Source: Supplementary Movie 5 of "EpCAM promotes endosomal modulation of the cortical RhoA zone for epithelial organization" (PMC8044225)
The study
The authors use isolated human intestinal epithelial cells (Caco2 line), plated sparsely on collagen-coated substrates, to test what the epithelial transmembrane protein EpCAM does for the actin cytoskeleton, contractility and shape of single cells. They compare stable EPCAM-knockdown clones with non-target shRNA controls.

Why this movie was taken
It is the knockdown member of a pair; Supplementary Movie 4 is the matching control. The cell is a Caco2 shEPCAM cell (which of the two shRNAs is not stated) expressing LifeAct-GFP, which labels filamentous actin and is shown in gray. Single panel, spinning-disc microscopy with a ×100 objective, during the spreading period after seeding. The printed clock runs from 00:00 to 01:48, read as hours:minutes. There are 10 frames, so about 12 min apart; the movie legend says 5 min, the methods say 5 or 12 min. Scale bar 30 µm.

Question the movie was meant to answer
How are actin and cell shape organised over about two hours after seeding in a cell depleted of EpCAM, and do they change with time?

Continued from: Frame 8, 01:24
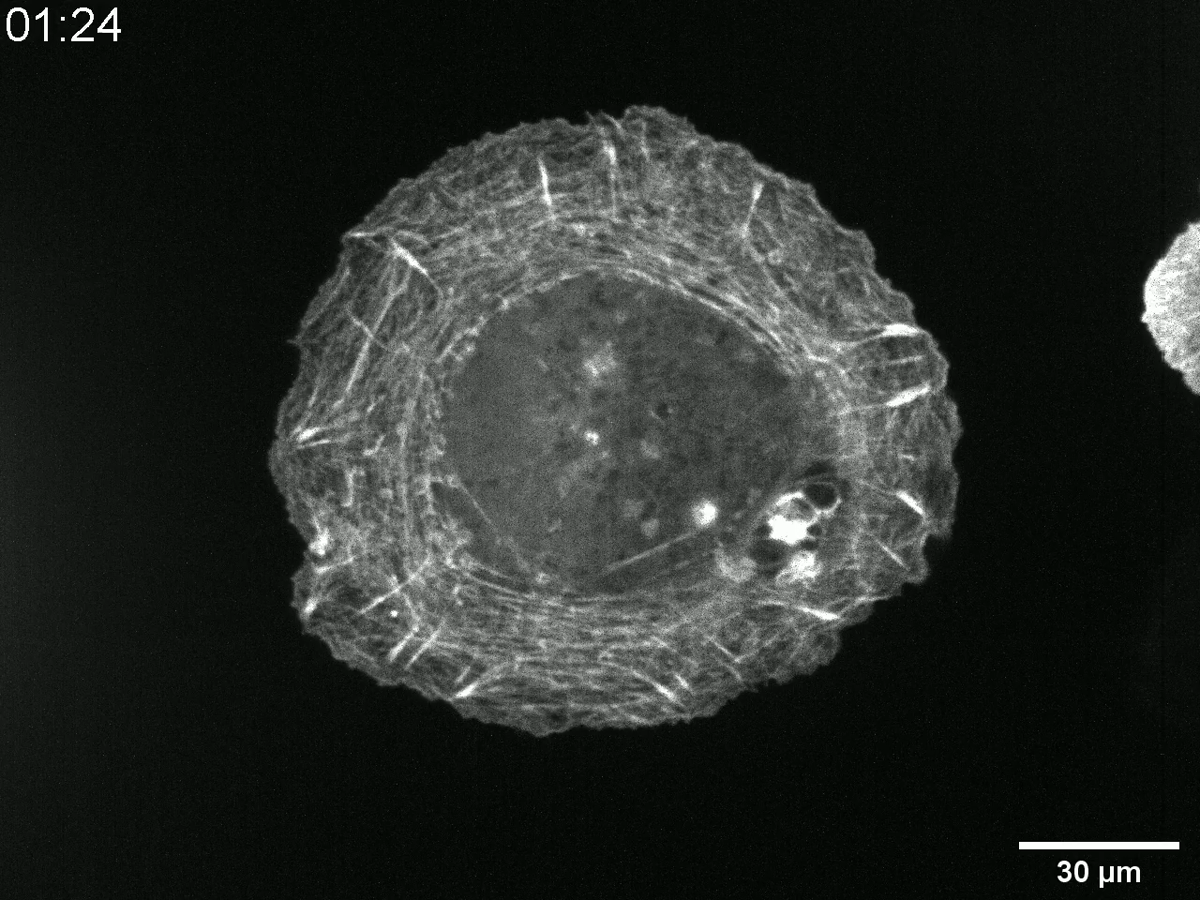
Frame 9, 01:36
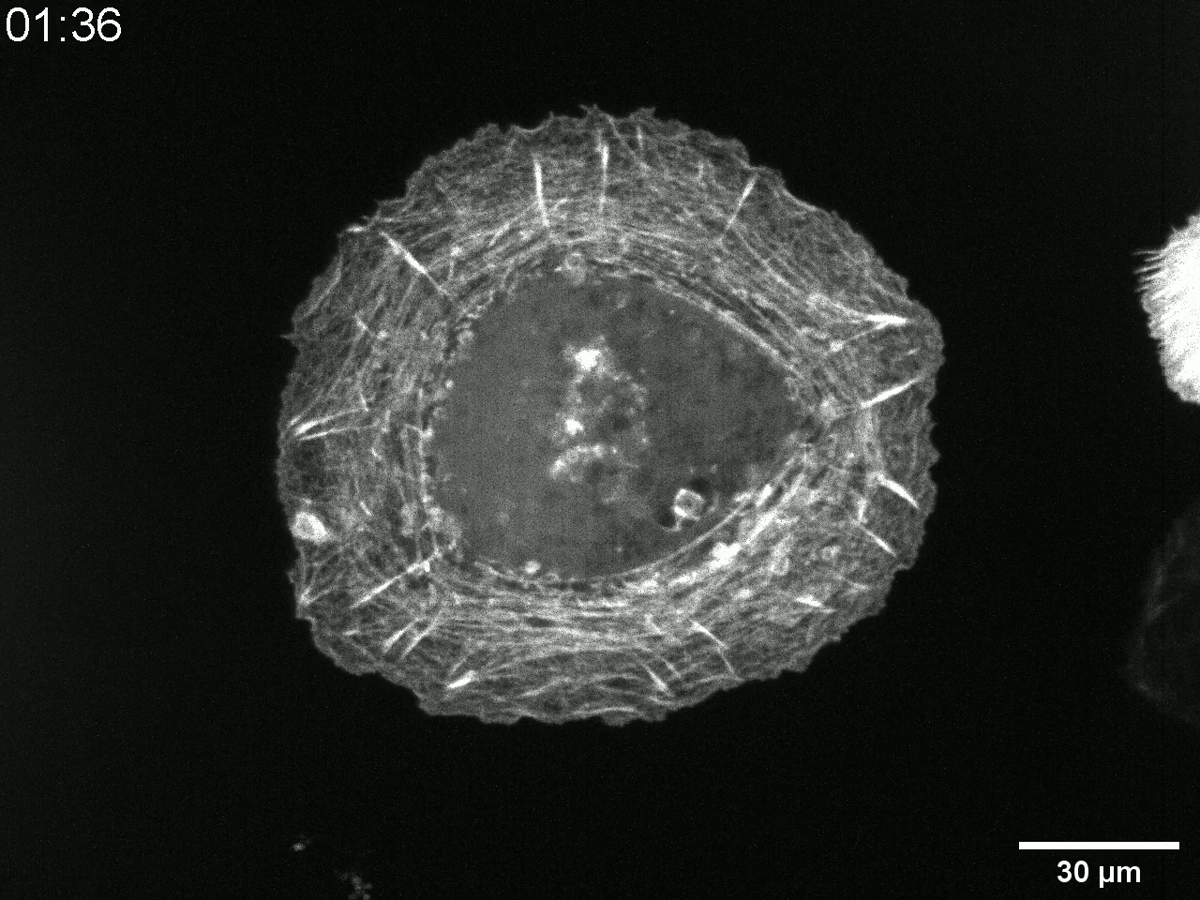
The cell has closed its contractile belt and is now holding it under what looks like balanced tension. Dense circumferential bundles fill the lower-right gap where the vacuole cluster sat, and the last prominent interior fibre has gone. Most radial bundles persist, and arcs kink where they meet the inner ends of several. This supports the idea that the radial bundles tether the belt to adhesions while myosin II pulls it inward. The tethers are not rigid, though: at the right corner the margin and the bundle tips have both drawn in by about 3 µm, so adhesions there may be slipping or being replaced. The inner border has narrowed only slightly, to about 70 µm at its widest, and tapers toward that corner.

One actin-rimmed vesicle about 6 µm wide now lies inside the belt, flanked by small dark vacuoles. It sits within about 4 µm of where the compact F-actin body was, so it is probably that body remodelled rather than a vesicle that travelled some 20 µm from the cluster; the cluster itself has dispersed or been covered by the belt. Central F-actin puncta have brightened again after fading since 00:36, perhaps endosomal actin or a focus change. The neighbours remain out of contact.

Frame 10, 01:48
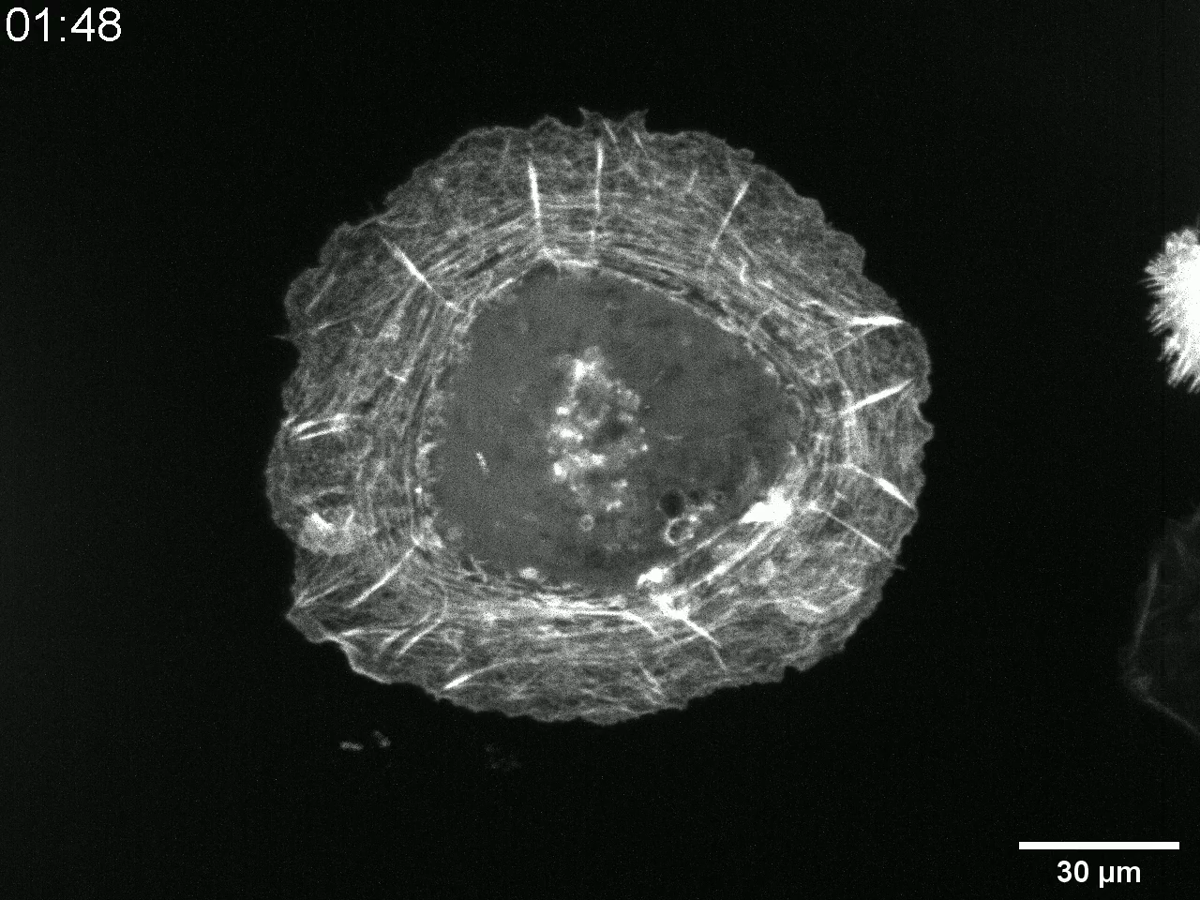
The cell is refining its contractile belt rather than building another structure. The inner border stays near 70 µm at its widest, so large-scale belt closure has stalled, and spread area has slipped by only another 1 to 2%. That leaves it about 11% below its 00:24 peak: a slow withdrawal of the margin, not further spreading. Most radial bundles keep their places, but several now reach further inward; one at lower right has roughly doubled in length, to about 17 µm, and a thin thread continues from its outer end beyond the margin, probably a retraction fibre. Arcs run between the bundles' inner ends in straighter segments, making the belt more polygonal and blunting its right-hand taper. This strengthens the case for tethering: myosin II probably pulls along the arcs while adhesion-linked bundles, elongating by actin polymerisation, resist.

Where the belt meets the centre at lower right, dense F-actin clumps have brightened beside several small vacuoles. Multiple vacuoles, together with a larger actin-rich cup at the bulging lower-left margin, favour macropinocytosis over a single lumen, but uptake is not shown. Thus, this EpCAM-depleted cell lost and then regained radial order within two hours; only comparison with controls can show what depends on EpCAM.

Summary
A single cell spreads when branched-actin polymerisation and integrin grip advance its edge. Myosin II is thought to compact actin into arcs, with adhesion-linked radial bundles resisting the pull. This EpCAM-depleted Caco2 cell began compact and blebbing (00:00), and by 00:12 it had flattened to about 120 µm, with fine radial fibres around a circumferential ring. By 00:24 the ring had thickened and bent around star-like nodes, and spread area had peaked.

From 00:36 the cell took this ring apart, replacing it with oblique interior bundles while arcs gathered near the edge. By 01:00 those arcs formed a separate, wider ring. The cell then lost its interior bundles and filled a broad belt whose inner border moved from about 90 to 70 µm across (01:00 to 01:24), consistent with inward arc flow. By 01:48 short radial bundles spanned a closed, slightly polygonal belt. Spread area fell by about 11% after 00:24, most clearly between 01:00 and 01:12, so remodelling accompanied a slow withdrawal of the margin. Sizes follow the printed bar, which may be about twofold too large; LifeAct shows F-actin, not tension, so the contractile roles are inferred.

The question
The movie answers the descriptive question clearly for one cell. Actin and shape both change with time, on different schedules. Shape changes mainly between 00:00 and 00:24, and the cell then stays nearly round (length to width about 1.1) without moving off. Actin keeps reorganising: ring with nodes (00:24), oblique bundles (00:36 to 00:48), second ring (01:00), then a circumferential belt with radial bundles and few interior fibres (01:24 to 01:48).

The matching control cell in Movie 4 behaves differently. It concentrates F-actin in two or three lobes by 00:20 to 00:30, then becomes a crescent (length to width about 1.6) with a thick bundle along its convex edge, and its centre shifts about 26 µm in two hours. The pair therefore suggests that EpCAM loss favours a persistent, all-round actin belt over polarised actin. It cannot prove this: each movie follows one cell, the two may have started at different stages of spreading, a knockdown cell in Movie 3 does break symmetry into a C-shape, and in another study 76% of unmodified isolated Caco-2 cells spread circularly on collagen without persistent migration (PMC12387757). Misplaced contractility would fit, but neither LifeAct movie measures it.

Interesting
First, the cell built two rings in succession, the second outside the remnant of the first (01:00). Contractile actin may be renewed from the edge rather than maintained. I am confident of the sequence, less so of the mechanism, because a single focal plane could shift between basal bundles and higher arcs. Faster imaging in several planes with tagged myosin II, plus acute ROCK or Arp2/3 inhibition, would test it.

Second, the fibres tilted mainly with one handedness, most strongly at 00:36 to 00:48, then regained radial order. Unmodified Caco-2 cells also have one-handed, tilted peripheral stress fibres, and the inhibitor SMIFH2, which is not strictly specific for formins, replaces them with radial fibres and concentric actin (PMC12387757). In fibroblasts, such tilting instead leads on to parallel stress fibres (PMC6432717). Falling formin activity could thus explain the late pattern here, but that is a guess from one cell. Measuring fibre angle in many control and knockdown cells, with paxillin labelled, would show whether it recurs.

Third, actin-rimmed vacuoles and dense clumps appeared near the belt's inner border (01:24), and central puncta that had faded since 00:36 brightened again by 01:36. This may reflect macropinocytosis or altered endosomal traffic; confidence is low, since focus changes or light stress could contribute. Dextran uptake, Rab5 and Rab7 markers, and lower light doses would distinguish these.

